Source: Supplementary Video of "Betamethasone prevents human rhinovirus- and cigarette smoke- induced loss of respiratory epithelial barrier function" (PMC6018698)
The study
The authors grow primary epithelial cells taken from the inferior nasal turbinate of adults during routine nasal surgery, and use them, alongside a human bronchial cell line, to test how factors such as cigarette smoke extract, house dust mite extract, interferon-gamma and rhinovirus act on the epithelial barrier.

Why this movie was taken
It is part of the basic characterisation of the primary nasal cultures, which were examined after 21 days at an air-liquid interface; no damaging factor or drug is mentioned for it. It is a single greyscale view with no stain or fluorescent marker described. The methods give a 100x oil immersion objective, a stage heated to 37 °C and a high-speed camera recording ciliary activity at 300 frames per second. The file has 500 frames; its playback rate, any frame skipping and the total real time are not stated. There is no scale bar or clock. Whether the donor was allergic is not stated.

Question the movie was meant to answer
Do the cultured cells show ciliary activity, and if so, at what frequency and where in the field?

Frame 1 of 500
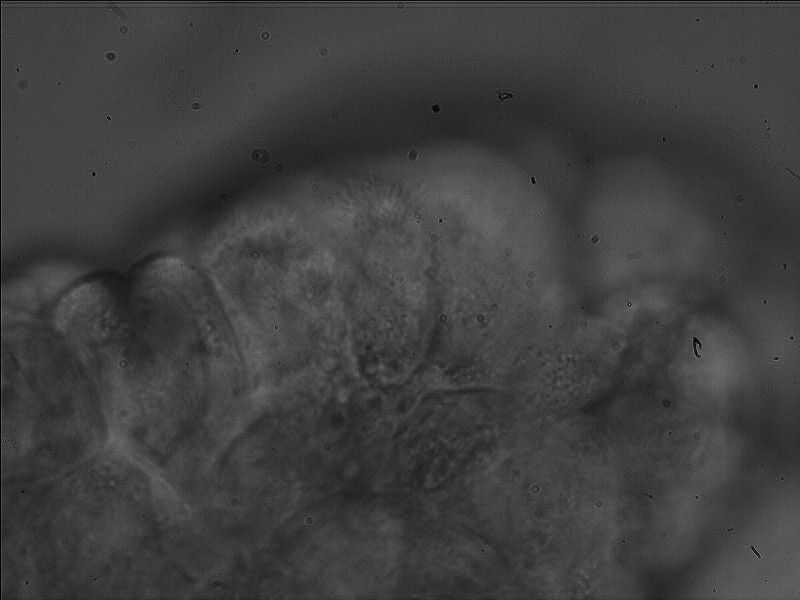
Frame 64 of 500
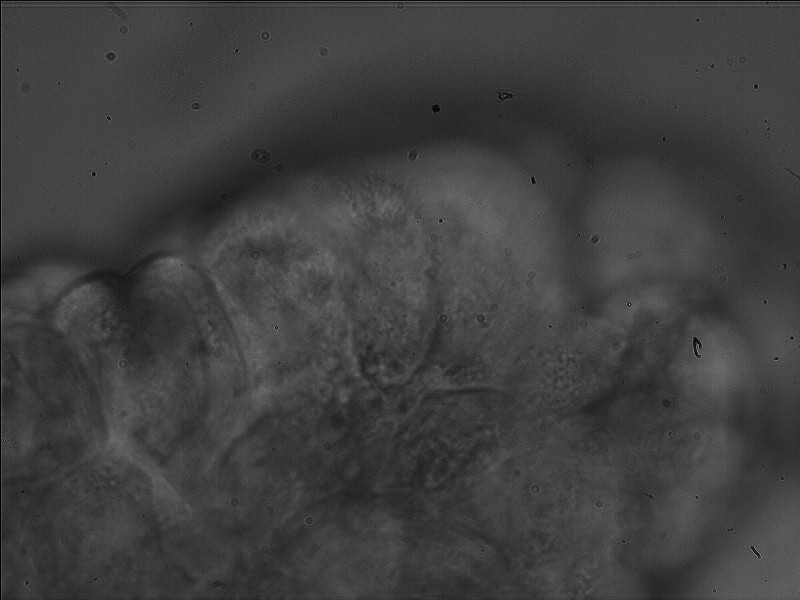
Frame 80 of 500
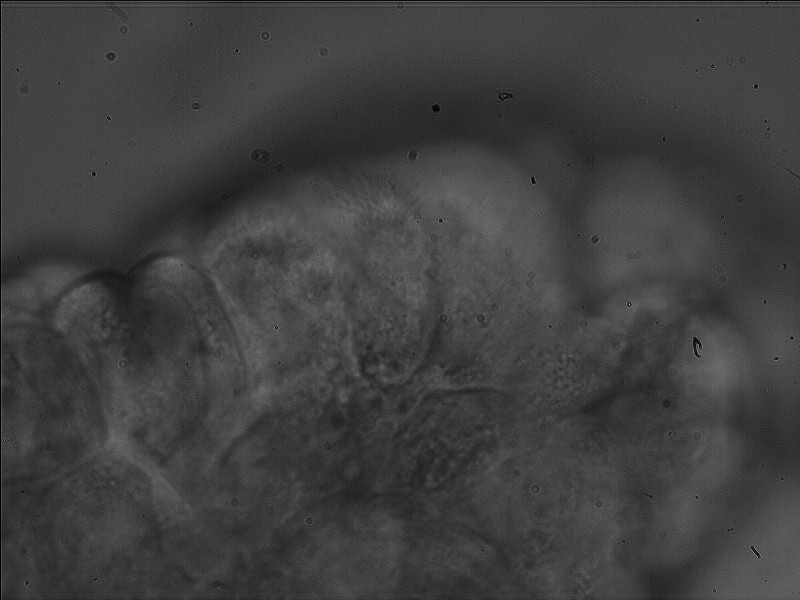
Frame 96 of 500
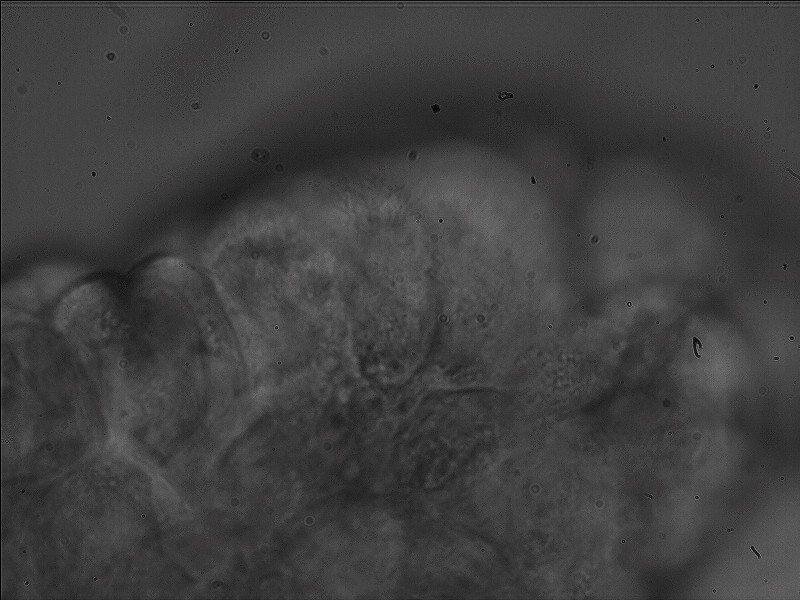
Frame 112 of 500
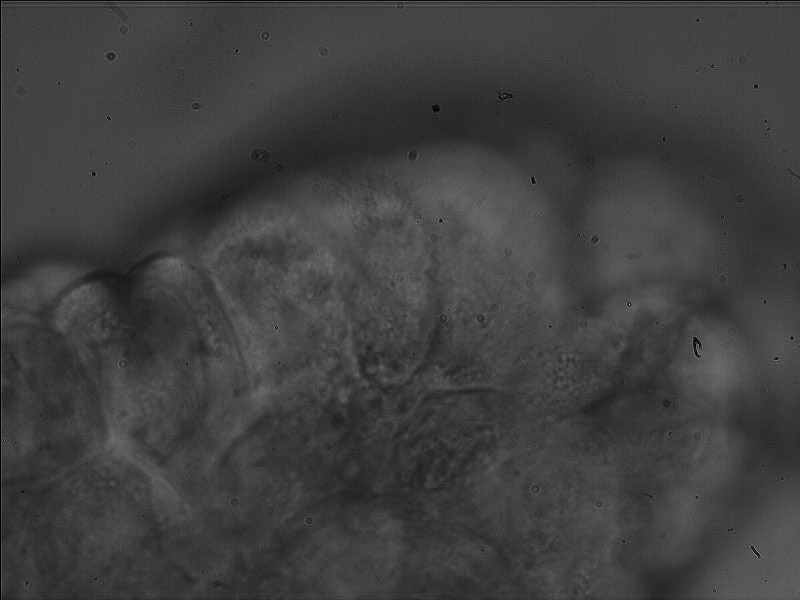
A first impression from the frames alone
One apparent tuft contains two beat rates with a fairly sharp boundary. Cilia facing the fringed cell make 18 beats between frames 10 and 478, averaging 11.5 Hz. Far-side cilia average 9 to 10 Hz and are less regular, so the halves drift in and out of step. Cilia on one cell usually share a similar rate (zebrafish nose, PMC9940908), so two adjoining or overlapping cells are the likelier explanation, but no border is visible at the tuft. If it were one cell, separate rate control within one apical surface would be unusual. In either case, closely spaced groups of cilia are failing to lock together.

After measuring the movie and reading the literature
One cilia tuft, two unlocked beat rates
In the one beating tuft of a cultured human nose-cell movie, the left side beats steadily about 11.5 times a second while the right side beats less regularly, mostly at 9 to 10, and the two do not keep step; two neighbouring cells are the likeliest but untested reason.

The cause cannot be tested in this movie: nothing labels cell borders, and the paper has no second movie. What follows concerns one tuft.

Ciliated nasal cells are seen edge-on, and strong rhythmic motion is confined to one small brush. The first reader said that it holds two beat rates. That is confirmed, with a qualification. On the side facing the fringed cell, 11 of 14 image blocks peak above 10.9 Hz; on the far side 8 of 10 peak below 10.3 Hz, and both far-side exceptions sit at the border. The left signal is regular: 18 intervals at 11.5 Hz, varying by 3%. The right varies by 13-17%.

The two sides do not keep step. Without choosing a reference, 45 of 91 left-left block pairs stay locked, 4 of 45 right-right pairs, and 0 of 140 left-right pairs. So the left is largely one coherent group; the right is not one oscillator at all. "Two rates" really means one steady group beside a slower, mixed one.

The change is fairly abrupt: fast pixels fall from 47% to 4% over about 12 pixels, and both peaks coexist there, as overlapping cilia would give. Against a clean step, a sigmoid fits only slightly better than a line, and about a fifth to a quarter of pixels inside the left side are slow. Static areas and a split-half repeat argue against noise, and separate second harmonics argue against a focus artefact.

The likeliest cause is two or more neighbouring cells seen as one brush (about 70%). The averaged image has two bright mounds with a dip at x 370 and a dark band under the right one. But the rate border lies 5-15 pixels beyond the dip, other dips exist, and right-side incoherence does not look like one orderly cell. Cilia of one zebrafish cell share similar rates, which favours separate cells. One cell with independent groups remains possible (about 20%).

Failure to lock is not surprising: close Volvox flagella tolerate up to about 10% mismatch, and this is about 20%. Applying that here is inference.

The source paper reports a normal 12-14 Hz and calls the movie representative. Figs 1-4 and S1 show no beat rates. Patchy rates and limited coordination are already described in human airway cultures, and zone-by-zone rates in nasal brushings. What is new is only this measured local example.

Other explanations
1. One cell with independently beating cilia groups (about 20%). For: no membrane resolved; 4 of 45 right-right pairs locked shows one side can be internally disordered. Against: two mounds and one-sided dark band; 45 of 55 fast-left pairs locked and 0 of 140 left-right pairs; zebrafish precedent.
2. False second rate from focus entry/exit or harmonics (about 4%). For: line-of-sight overlap and harmonics are present, and could contribute to right-side irregularity. Against: each side has its own second harmonic (about 22.9 v 18.3-19.2 Hz); phase slips about four cycles.
3. Smooth rate gradient (about 4%). For: sigmoid barely beats line. Against: few intermediate pixels from x 336 on.
4. Camera, flicker, drift, splice or compression artefact (about 2%). Against: checks.

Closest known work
Nearest: PMC13672628 (passages opened): human airway air-liquid cultures show patchy beat-rate maps and coordination limited in space and time. Same tissue class and phenomenon; differs in being field statistics, not one side-on tuft.
PMC4518898 (opened abstract): nasal brushings segmented into zones each with a frequency, giving synchronization information; no step or drift shown in the abstract.
PMC9940908 (opened): zebrafish frequency patches, similar rates within a cell, local synchronization; fish, labelled cells.
PMC6467870 (opened): 2D airway cultures do not beat uniformly or synchronously across a field.
PMC5799192 (opened): bronchial frequency map and dispersion; no pair drift in passages read.
PMC4113993 (opened): Volvox flagella lock or drift by spacing and mismatch.
Left as new: only the measured rate border and phase drift inside this one tuft.

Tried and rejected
Single beat trace for the right half: mixes components, 8.86 Hz by peaks v 9.74-10.03 Hz spectrally in the two halves. Sigmoid v line as proof of a step: not decisive. NMF component count: error kept falling at 2, 3 and 4 components. Left-reference phase map: reference overlapped some left blocks, replaced by all-pairs phase. Time-reversed phase null: not a valid null for same-frequency pairs, so not used. Ten searches (nine used) found no direct report of two neighbouring human airway cells drifting in phase.

